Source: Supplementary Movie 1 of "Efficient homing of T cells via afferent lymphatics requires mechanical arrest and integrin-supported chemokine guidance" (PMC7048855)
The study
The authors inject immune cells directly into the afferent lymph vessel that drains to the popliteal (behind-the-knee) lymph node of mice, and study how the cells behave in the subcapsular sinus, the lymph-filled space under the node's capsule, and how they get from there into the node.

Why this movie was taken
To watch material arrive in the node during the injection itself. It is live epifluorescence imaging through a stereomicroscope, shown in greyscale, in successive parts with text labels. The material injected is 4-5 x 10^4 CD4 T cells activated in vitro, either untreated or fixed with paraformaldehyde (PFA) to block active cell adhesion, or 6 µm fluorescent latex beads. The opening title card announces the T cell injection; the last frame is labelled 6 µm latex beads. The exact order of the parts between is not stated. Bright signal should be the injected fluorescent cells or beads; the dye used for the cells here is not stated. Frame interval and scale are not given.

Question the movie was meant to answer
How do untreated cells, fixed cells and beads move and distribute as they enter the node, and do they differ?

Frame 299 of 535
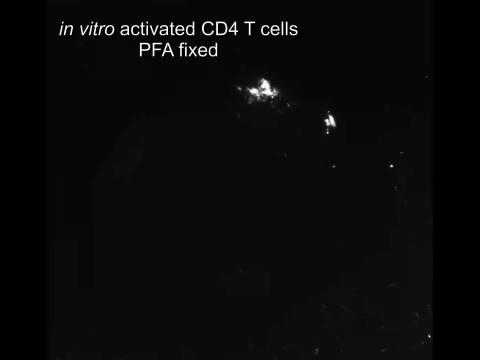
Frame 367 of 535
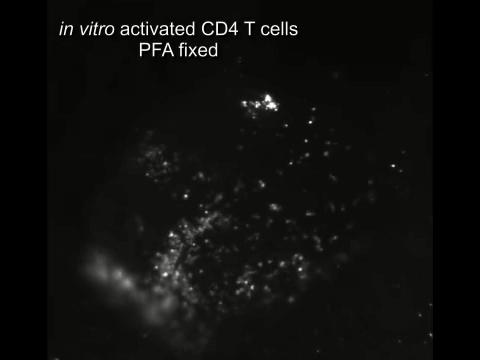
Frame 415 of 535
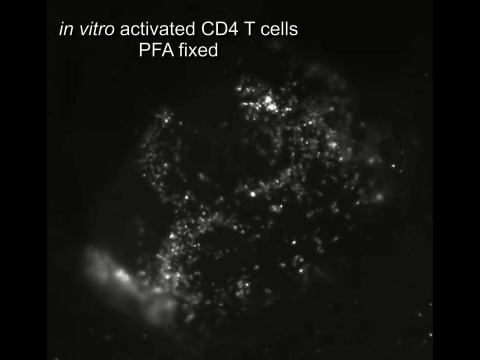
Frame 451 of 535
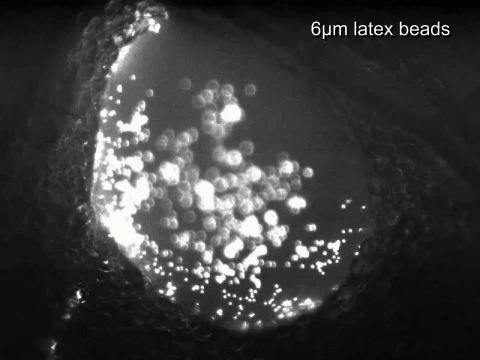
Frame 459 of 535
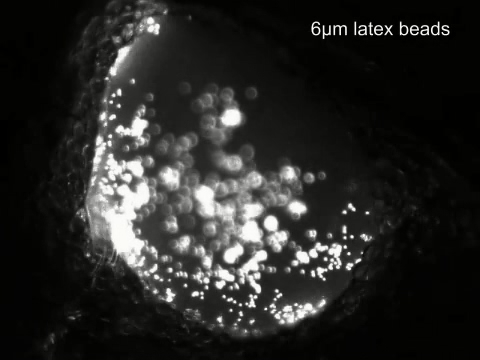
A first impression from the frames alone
Fixed cells outline rounded cell-poor territories. Seen: fixed cells settle in curved bands that border smooth, rounded empty areas, and these borders sharpen as more cells arrive. The untreated band also has a rounded inner edge. Known: follicles lie beneath the subcapsular sinus, with interfollicular regions between. Inference: passive particles may map sinus relief or flow, lodging in grooves between follicles and skipping domes. If so, flow alone would place cells at interfollicular zones, which active homing might otherwise get credit for.

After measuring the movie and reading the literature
One patch stays nearly empty of fixed cells
In one mouse lymph node, chemically fixed T cells injected through a lymph vessel surrounded one rounded patch whose centre stayed almost empty to the end of the clip while its edge crept inward, but nothing in the movie shows what lies beneath it, and chance clustering of cells is not excluded.

What cannot be tested comes first. The movie has no follicle stain, sinus depth, flow measurement or scale, so the cause of any empty area is open. The case is one node and one injection.

When fixed T cells are injected, they do not cover the visible face of the node evenly. Of two patches examined, one is larger than random or density-matched placement allows: 27-29 px free radius against a limit of 20-22 px, with 0 of 150 simulations as large. Clustered placement weakens this, with p from 0.03 to 0.73 depending on cluster size and threshold. The second patch, lower down, looks convincing by eye but stays within chance (p=0.07-0.72).

The first reader said the borders sharpen. For the upper patch, the rim moves inward, mostly after frame 405: the circle empty at frame 345 gains from 1 to 12 spots. The core stays nearly empty, 1 of 159 spots at frame 345 and 2 of 351 at frame 415, while a same-size circle in the left band goes from 20 to 31. So the movie shows a narrowing edge around a persistent core, not a patch filling up. The core circle was chosen at the end, so its final emptiness is partly by construction. The paper's Fig. 3j, apparently the same node at a later time, has cells inside the patch and a smaller gap. Near the lower patch, 20 of 39 early spots had no later match, against 5 of 28 in the left band, but chance matching is high.

Uneven passive filling is the most likely reading, at about 50%, and fits the paper's sieve explanation; the flow cause is inference. Chance clustering (20%) and follicle relief (15%) remain. For follicles: the empty core, and the paper's beads gathering in interfollicular areas at high pressure, though with a disrupted floor. Against: cells inside the patch in Fig. 3j, and live cells in the sinus over follicle at 20 minutes in Fig. 2d.

The untreated part has one inner bay open toward the injection side, and the beads show no clear counterpart. Two other movies opened are close-ups.

The source prints the pattern in Fig. 3j without comment. Related papers opened do not map passive cells against follicles in the passages read. What is left as new is one measured patch. A whole-mount follicle stain straight after injection of fixed cells, in several nodes, would settle it.

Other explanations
1. Follicle domes skipped, grooves filled (first reader): about 15%. For: core empty throughout the clip; rounded shape; the source reports beads forced in at 100 kPa gathering in sinus and interfollicular areas, though it attributes this to a disrupted floor. Against: Fig. 3j has cells inside the patch; Fig. 2d at 20 min has many cells in the sinus over IgD+ follicle (live cells that could have crawled). Needed test, follicle co-stain: cannot be run.
2. Chance clustering: about 20%. For: clustered nulls give p=0.03-0.73 for the upper patch; the lower patch is within chance. Against: all random and density-matched nulls are exceeded; most clustered nulls were tighter than the data.
3. Focus or compression hiding dim cells: about 10%. For: coding blocks and faint late spots in the patch. Against: sharp cells around it, and a dark gap also in Fig. 3j. Needed test, a z-stack: cannot be run.
4. Late flow removing lodged cells (lower patch only): about 5%; noisy turnover counts.

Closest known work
Nearest: PMC7048855 (source, opened): same movie, same passive-arrest conclusion, Fig. 3j prints the pattern, and Supplementary Fig. 4 reports passive beads gathering in interfollicular areas under high pressure. What is left as new is only the measured nearly empty core with an inward-moving rim in one node.
PMC8231499 (opened at passages): live intra-lymphatic neutrophils in subcapsular and medullary sinuses, entering interfollicular areas in some conditions; sections after hours, not fixed cells during injection.
PMC9251010 (opened at passages): tracers form a belt at the cortex-medulla border, larger particles slightly more cortical; subcutaneous, 1 h later; no rounded voids in the passages read.
PMC11554713 (opened at passages): idealised spherical node flow model; no follicle relief or lodging particles in the passages returned.
PMC9626437 (search result only, not opened): spherical node flow model.

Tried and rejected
My first draft said the patch slowly fills; the fixed-circle counts show only its rim moving inward in the movie, so the claim was narrowed. First largest-gap search used a low threshold on one frame and missed the upper patch; clustered nulls were rerun on the same statistic. Empty-region segmentation gave merged irregular shapes (solidity 0.42-0.81), not discrete rounded territories. Transient-spot counts are contaminated by compression flicker. A check failed on an import; a check returned nothing and was rerun as a check.

